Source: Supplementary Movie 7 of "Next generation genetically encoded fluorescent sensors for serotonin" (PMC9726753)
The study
The authors build fluorescent sensors for serotonin (5-HT) by replacing the third intracellular loop of the human 5-HT1A receptor with circularly permuted GFP (cpGFP), and test several variants in cultured cells, brain slices and mice.

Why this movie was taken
It is part of the basic test of one variant, in which cpGFP was exchanged for its superfolder version. Cultured HEK cells transfected with this sensor are imaged live in a single green channel; green is the sensor's own fluorescence. 5-HT at 800 nM is applied once, and a "5-HT" label in the frame indicates the application. There is one panel, with a 10 µm scale bar. Timing is uncertain: the movie's description says 91 frames per second and 5 s in real time, but the general methods for HEK cell imaging give 1 frame per second for 2 min, which fits the 114 frames better. No clock is printed.

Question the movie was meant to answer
Does the sensor's fluorescence respond to 5-HT, and if so how, where in the cells and how uniformly between cells?

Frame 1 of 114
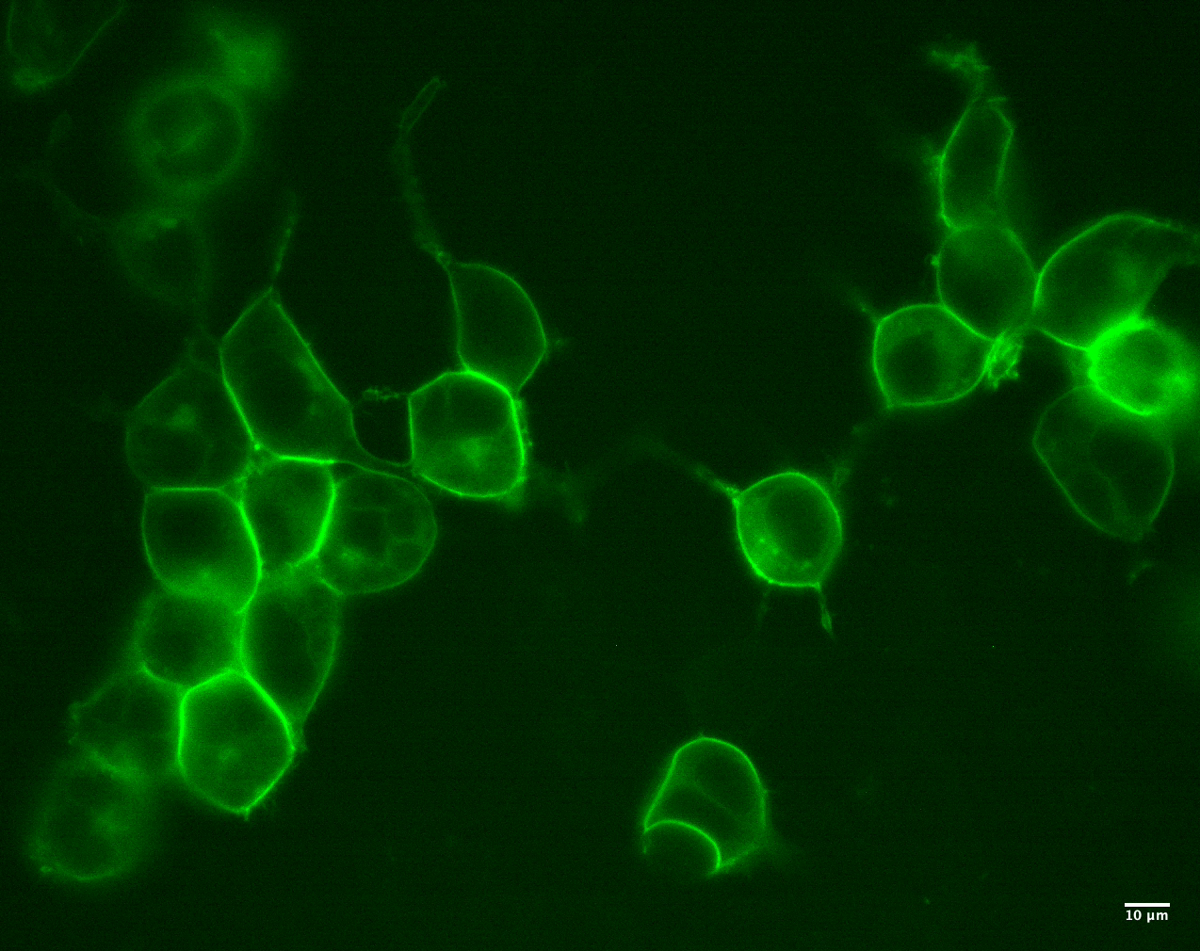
These HEK cells carry a receptor turned into a reporter: human 5-HT1A, a seven-helix membrane protein, with superfolder cpGFP replacing its third intracellular loop. In the native receptor, 5-HT binds from outside and shifts the helices, notably TM5 and TM6, letting the cytoplasmic side engage Gi/o proteins. Here TM5 and TM6 flank the cpGFP, so the same movement should alter the chromophore's surroundings and change its brightness, up or down. Whether the superfolder barrel, which generally folds more robustly, still feels that movement is what 800 nM 5-HT will test.

No 5-HT label is present yet, so this is the resting state, and the sensor already fluoresces without added ligand. The cells have delivered much of it to the plasma membrane: it outlines each cell and its thin processes, and is often strongest at contacts, where two neighbours' membranes probably add together. Fainter perinuclear patches and puncta probably hold sensor in the ER, Golgi or endosomes, out of immediate reach of external 5-HT, while several cells show dark, nucleus-like interiors. Brightness differs widely between cells, most obviously in one very bright rounded cell in the cluster, probably reflecting uneven transfection as well as focus, so each cell's response must be judged against its own baseline.

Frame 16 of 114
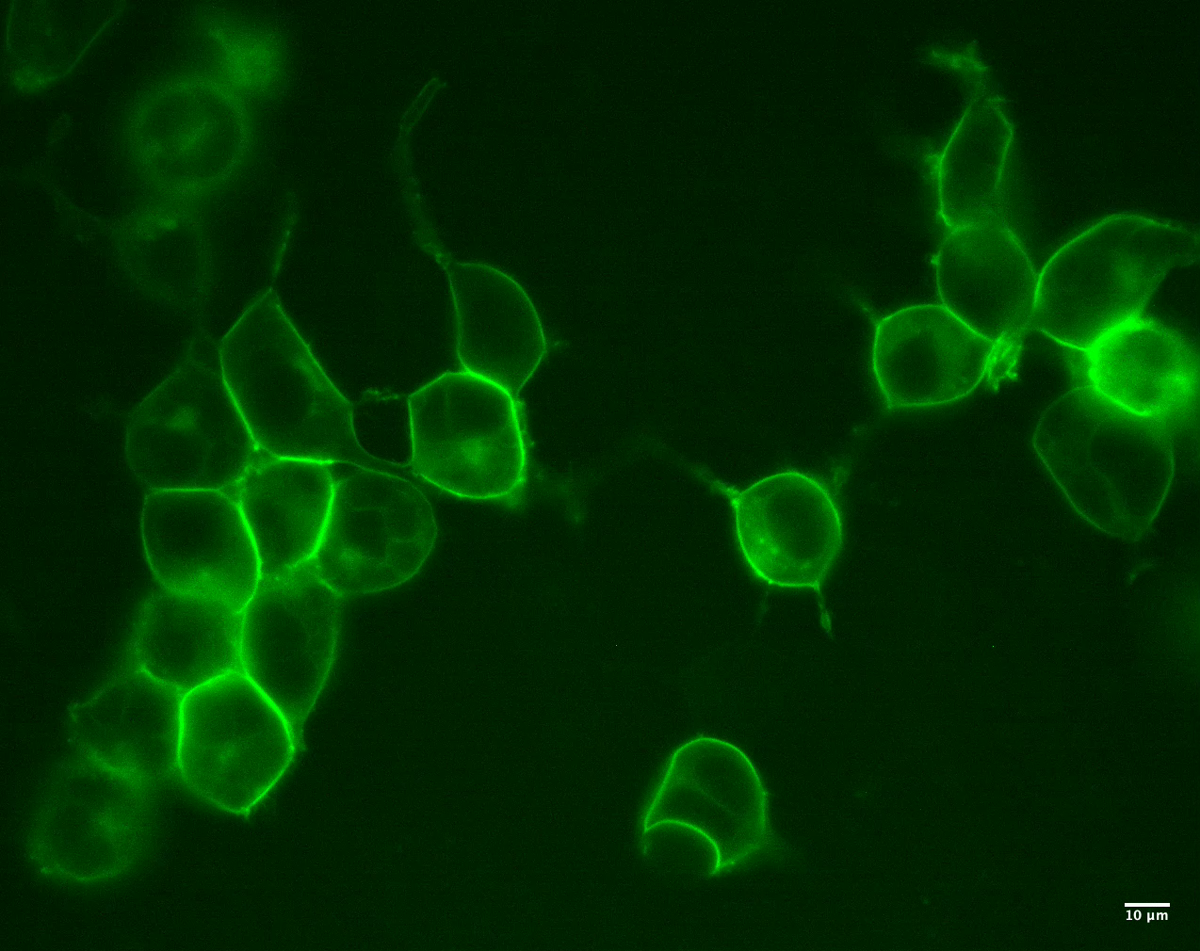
The sensor is still at rest: no 5-HT label has appeared, and the cells keep the same outlines, processes, contacts and internal patches, with no clear rise or fall in fluorescence at any membrane. The very bright rounded cell looks at most marginally dimmer, which would fit slight photobleaching rather than a receptor event. The steady signal suggests that the receptor population sits in a stable conformational balance, with the chromophore's surroundings unchanged on average, and that delivery to and removal from the plasma membrane cause no visible drift over these 16 frames.

This gives each cell a usable baseline. The persistent differences between cells support the view that they reflect expression and focus, not ongoing responses. A later brightness change that begins with the 5-HT label, especially along the membranes, could therefore be attributed to ligand much more safely than to spontaneous fluctuation or cell movement.

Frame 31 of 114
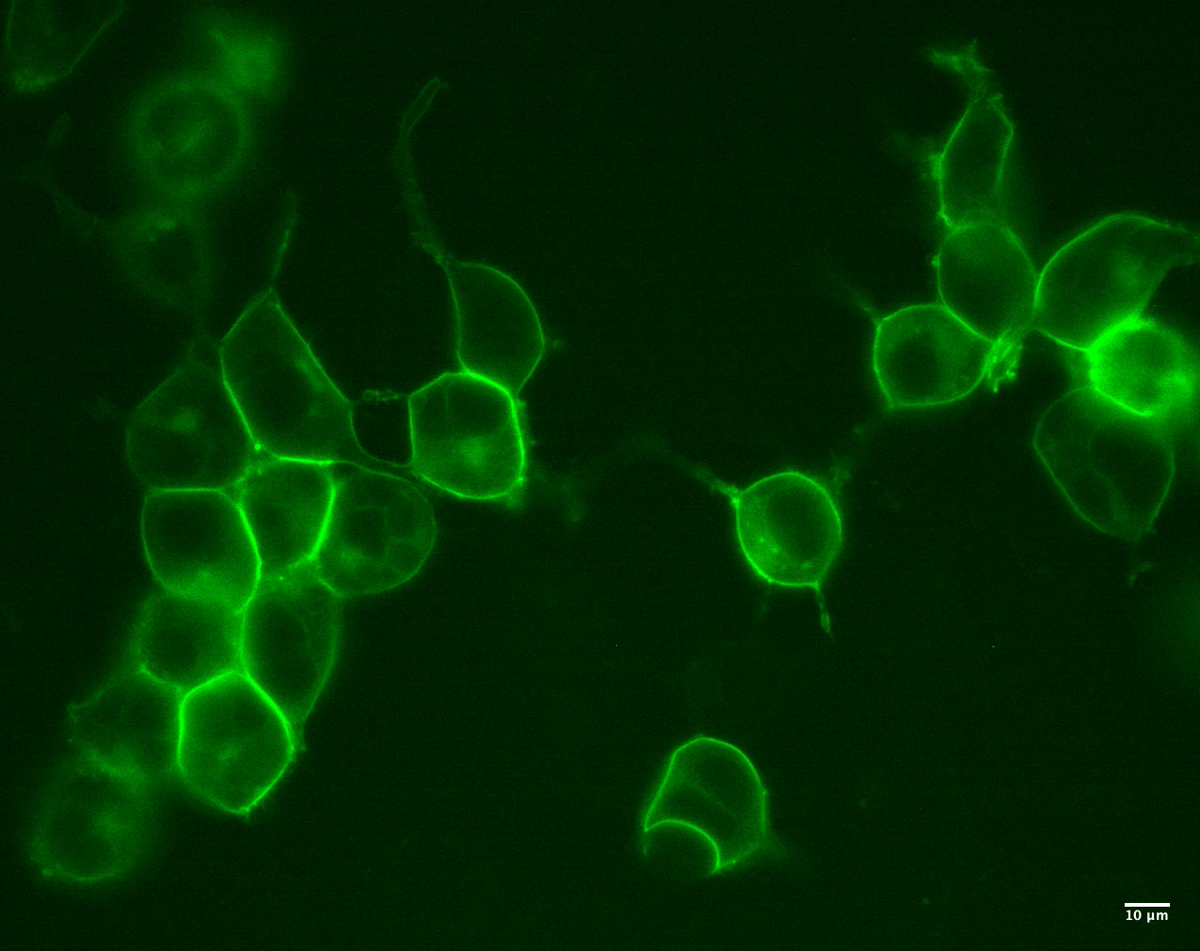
The sensor is still unstimulated: no 5-HT label has appeared, and the plasma membranes, cell contacts and processes keep their outlines, with no abrupt rise or fall in fluorescence. At most, the very brightest rounded cell and some of the diffuse interior glow look slightly fainter. A gradual change of this size is better explained by mild photobleaching or a small focus shift than by receptors changing conformation, since no cell's membrane changes in a distinct step.

The intracellular patches and the puncta in the isolated round cell also stay where they were, so the movie shows no sign of large-scale internalisation of the receptor or of new delivery to the surface. The baseline now spans 31 frames, and any slow dimming in it sets a limit on interpretation: a ligand response should appear as a clear departure from this trend, starting after 5-HT is added.

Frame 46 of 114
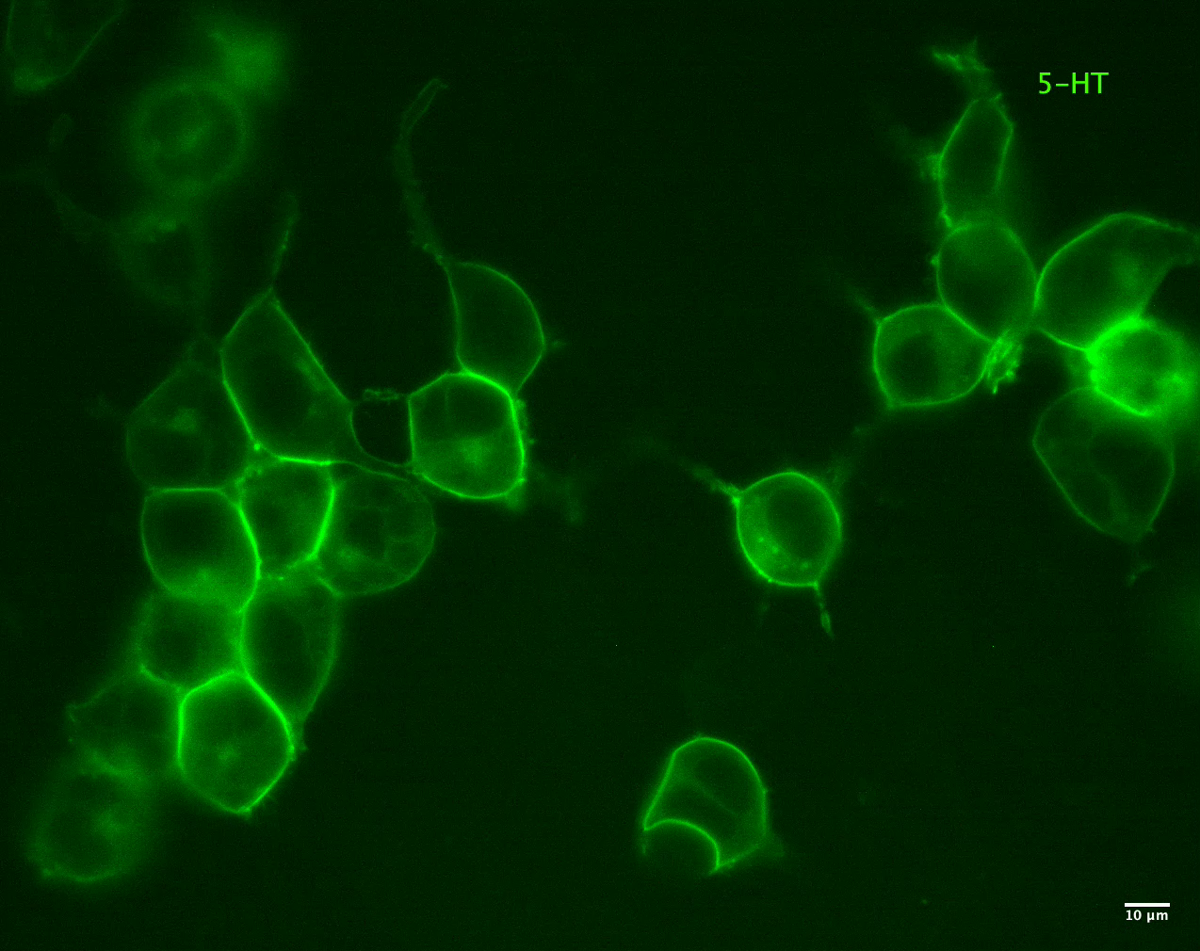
The sensor has now been given its ligand, with the 5-HT label appearing between frames 39 and 41, yet its receptors show no clear fluorescence response by frame 46. The plasma membranes, cell contacts and thin processes look nearly as they did before application. Any loss of brightness is slight and no larger than the slow fading already seen in the baseline, so it cannot yet be assigned to 5-HT.

Native 5-HT1A binds serotonin with nanomolar affinity, so 800 nM should occupy much of the surface receptor if the sensor keeps that affinity. The lack of a step probably means that 5-HT is still mixing and diffusing toward the cells, or that the superfolder barrel changes brightness only weakly or slowly. The uncertain clock matters here: the few frames since the label are several seconds at 1 frame per second, but only about 0.06 s at 91, too short for much delivery.

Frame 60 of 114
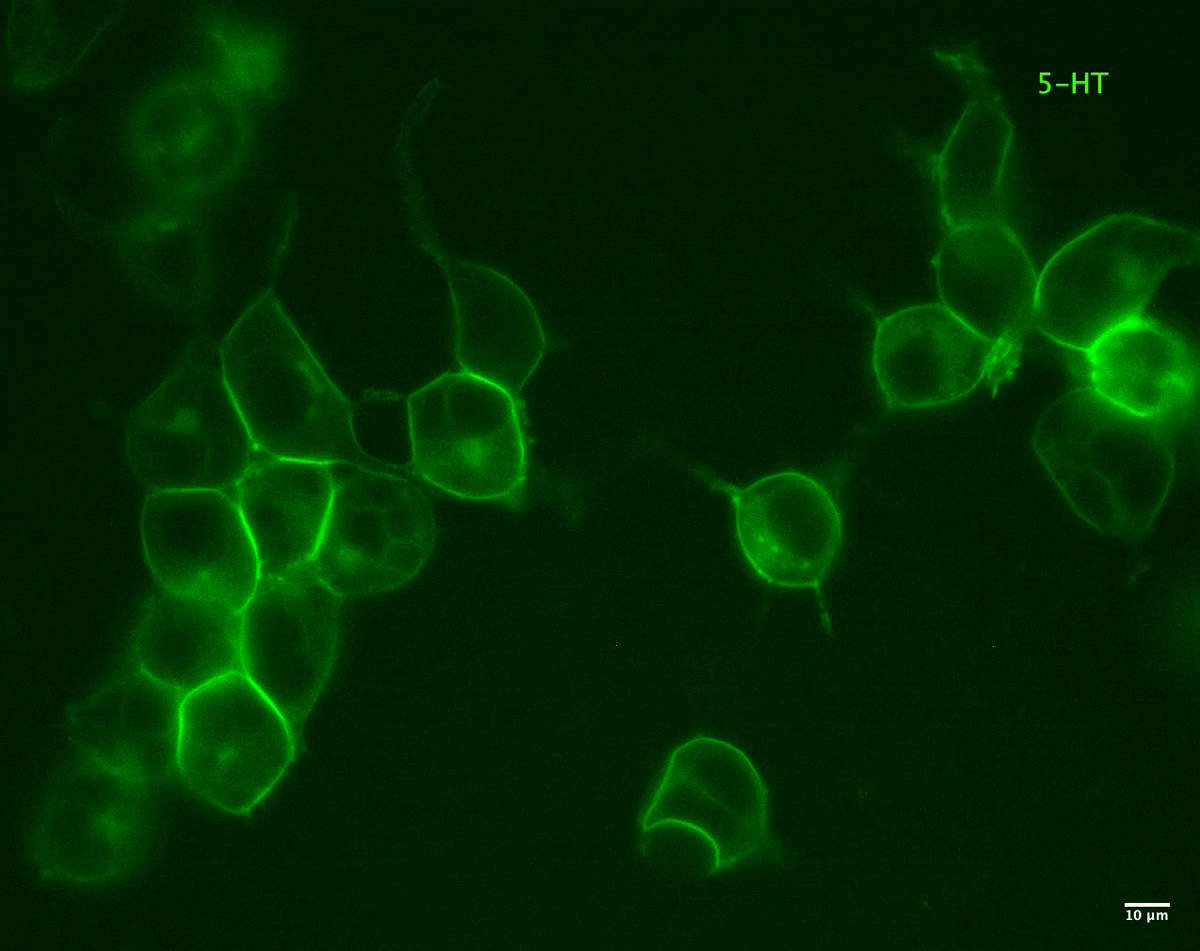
The sensor now appears to be responding to 5-HT by dimming, and the loss is mainly at the plasma membrane. Outer outlines, cell contacts and thin processes weaken gradually, most clearly after about frame 53, in both clusters and in the isolated cells. Perinuclear patches and the round cell's puncta change much less, and some internal membranes stand out better, probably because less surface glow overlies them.

This contrast argues against bleaching alone, which should fade both pools; a small focus shift could contribute. It fits ligand reaching surface receptors first, while charged 5-HT crosses membranes poorly. Binding probably shifts TM5 and TM6 so that the superfolder chromophore becomes less fluorescent, for example through solvent access or a changed protonation balance. Internalisation is a weaker explanation, as no new puncta accumulate. The lag after the label favours slow mixing and delivery, and the decline has not clearly reached a plateau.

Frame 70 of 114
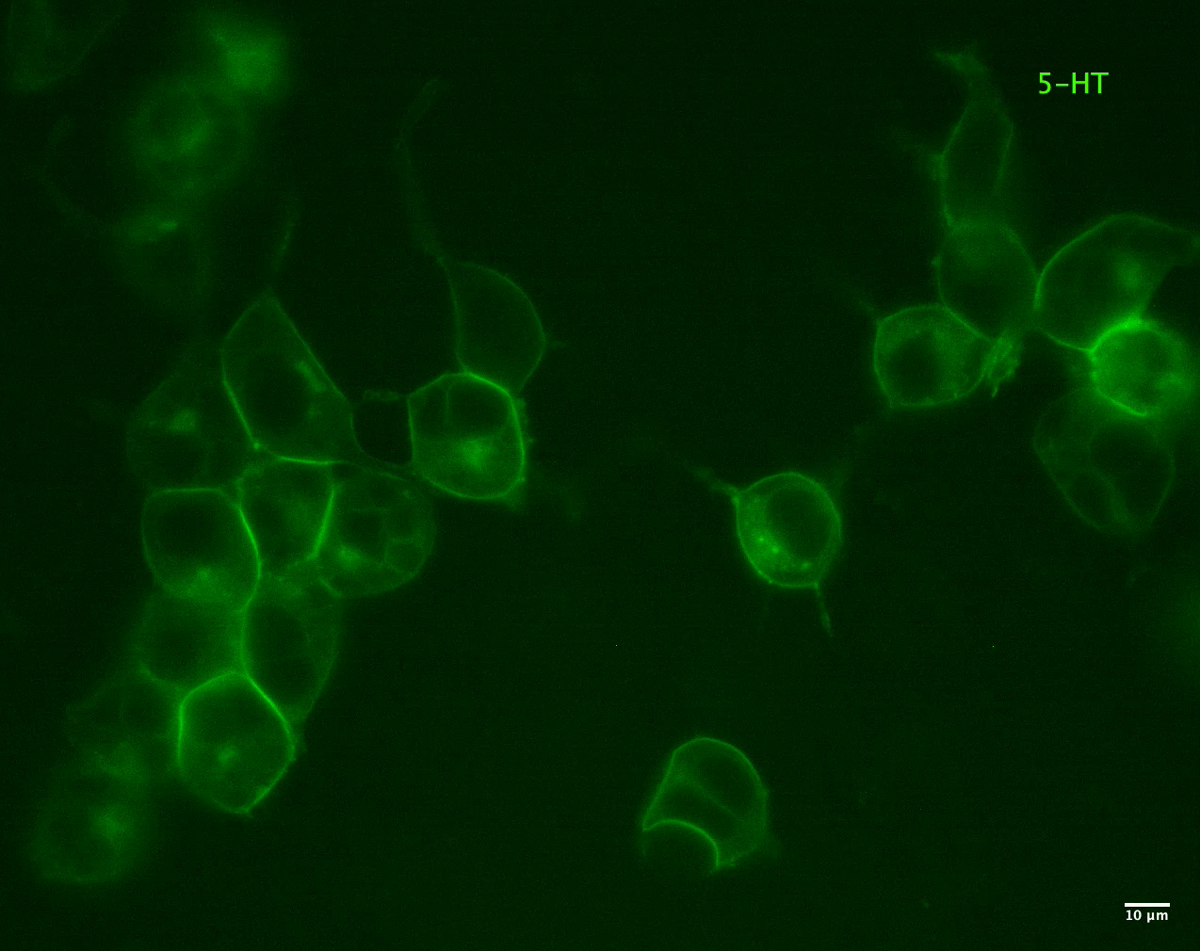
The surface receptors are now in the fastest part of the response: across the cells, membrane signal above its local surroundings drops from about three quarters of baseline at frame 60 to about half at frame 70, probably as more of them move into the ligand-bound, less fluorescent state. Every cell that can be judged dims. Strong expressers keep a clear rim and faint cells nearly lose theirs, mainly because they started differently, since each membrane loses a roughly similar fraction.

The timing is less even. Free outer edges lead, contacts between neighbours trail by about two frames, and the rim of the very bright, tightly packed cell still holds about 60% of its baseline at frame 70. Narrow clefts, and dense receptors capturing ligand on its way in, could slow 5-HT access there; glow from that cell's interior may exaggerate its lag.

Most perinuclear patches and the isolated cell's puncta lose far less and so stand out more. Because the third loop faces the cytosol in both pools, a general change in cytosolic pH should have dimmed both, which favours ligand access as the cause. The rims also stay sharp and in place, weakening the focus explanation, and no new puncta suggest internalisation. A plateau is still not clear; slow bleaching probably adds a little.

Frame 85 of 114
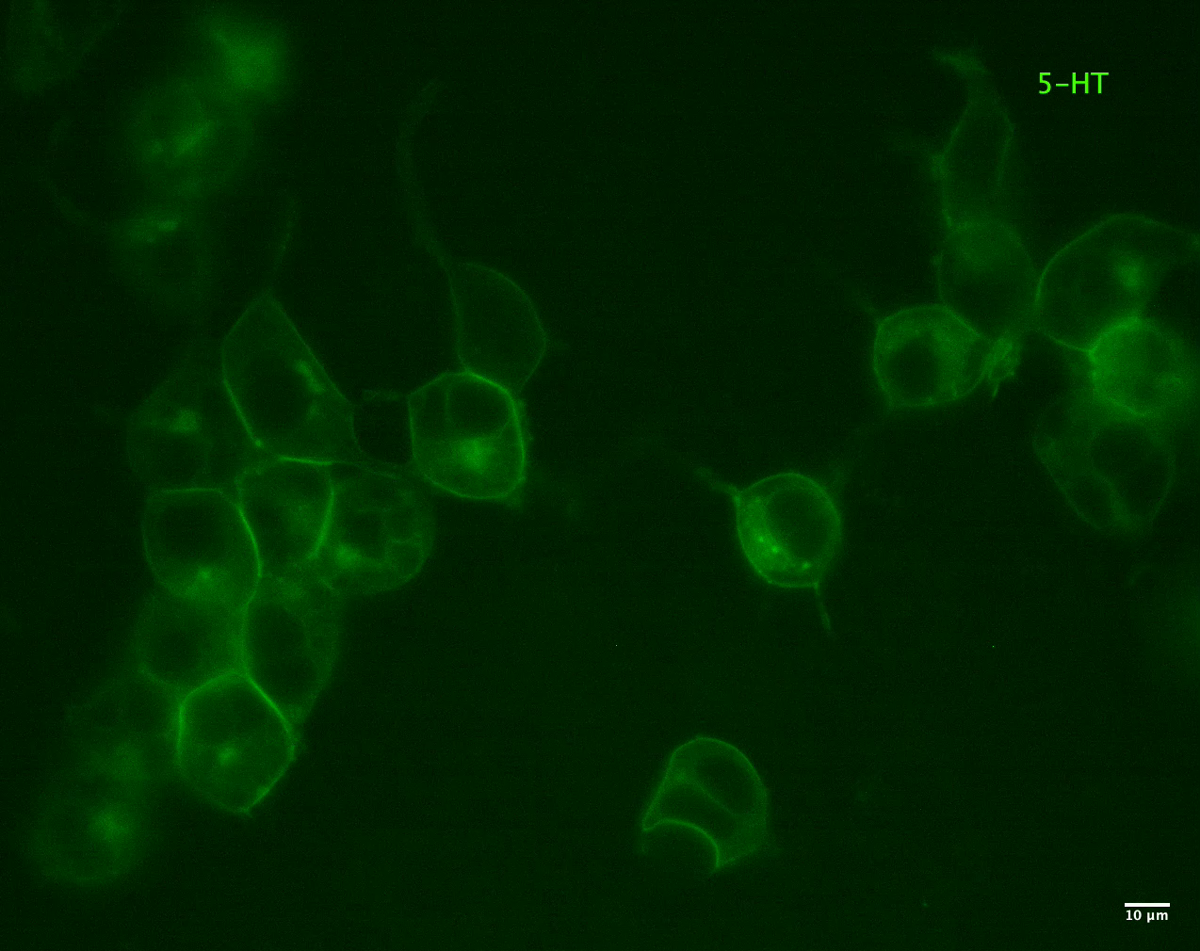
The surface sensor settles further into its dim state, and the response now seems to be nearing a plateau. Most of the remaining loss falls between about frames 70 and 77; from frame 80 to 85 the membranes hardly change, as expected if receptor occupancy is approaching its limit for this dose. A residual slow decline could be bleaching.

The very bright rounded cell changes most: its rim and neighbouring contact fade until the rim barely stands out from its diffuse interior. This qualifies the earlier note that strong expressers keep a clear rim, although other bright cells still do. Its tightly packed neighbours may have delayed 5-HT access, but a small shift of this rounded cell relative to focus could exaggerate the loss.

Perinuclear patches and the isolated cell's puncta persist without multiplying, so conformational dimming at the surface still explains the change better than receptor internalisation. The cells also keep their shapes and processes, arguing against general damage.

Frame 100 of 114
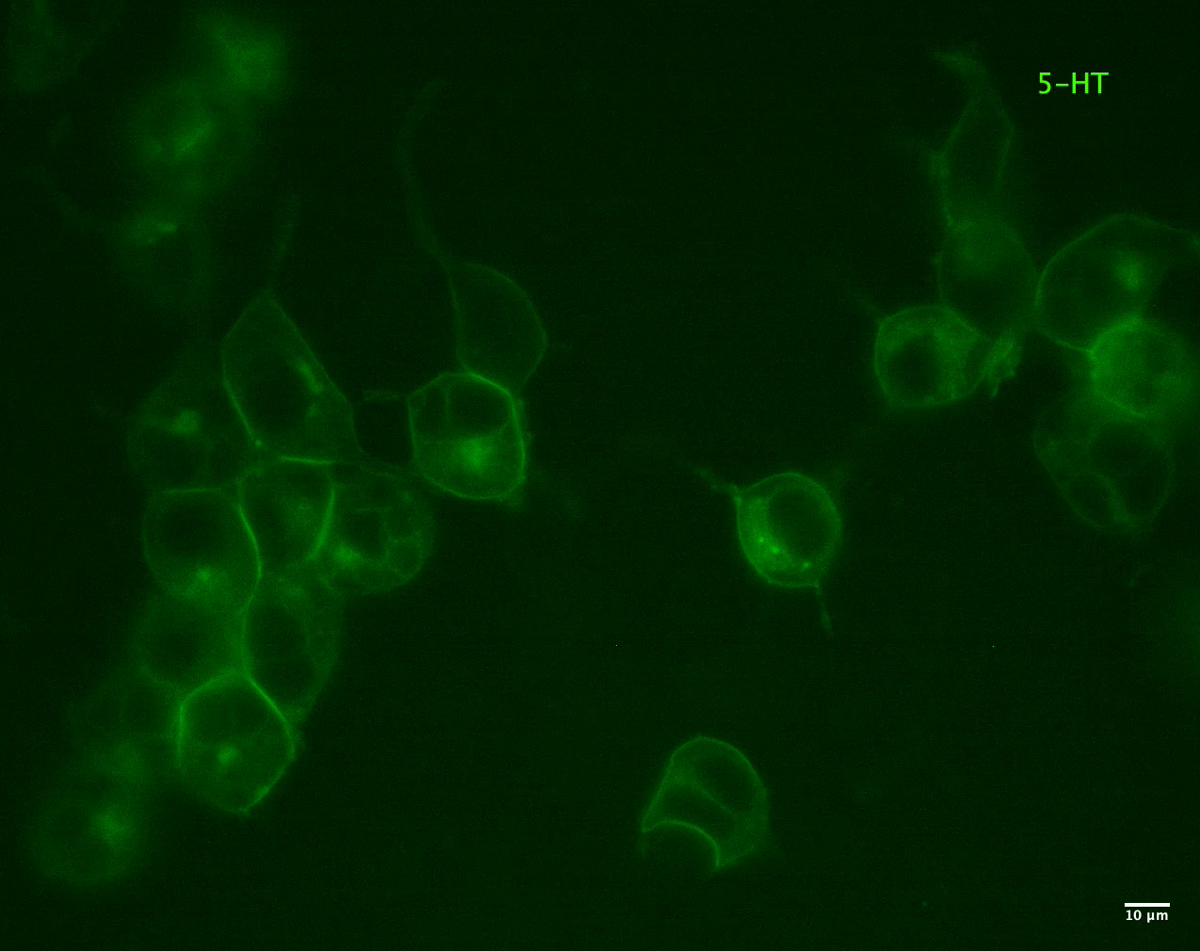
The surface sensor now holds its dim state: between frames 85 and 100 the membranes, cell contacts and processes lose at most a trace more brightness, with no step and no recovery. This supports the plateau suggested earlier. With 5-HT applied once and no visible rebound, the receptors probably remain near a binding balance set by this dose. Slow bleaching could explain the small residual fading.

Clear rims and contacts remain in the stronger expressers, so the response is a partial loss of fluorescence. Either the ligand-bound superfolder sensor still emits some light, or some surface receptors stay unbound; the movie cannot separate these.

Perinuclear patches, ring-like internal membranes in one clustered cell and the isolated cell's puncta stay in place without multiplying. There is thus still no sign of large-scale internalisation. Native 5-HT1A can desensitise through phosphorylation and arrestin, but the missing third loop probably weakens that coupling here.

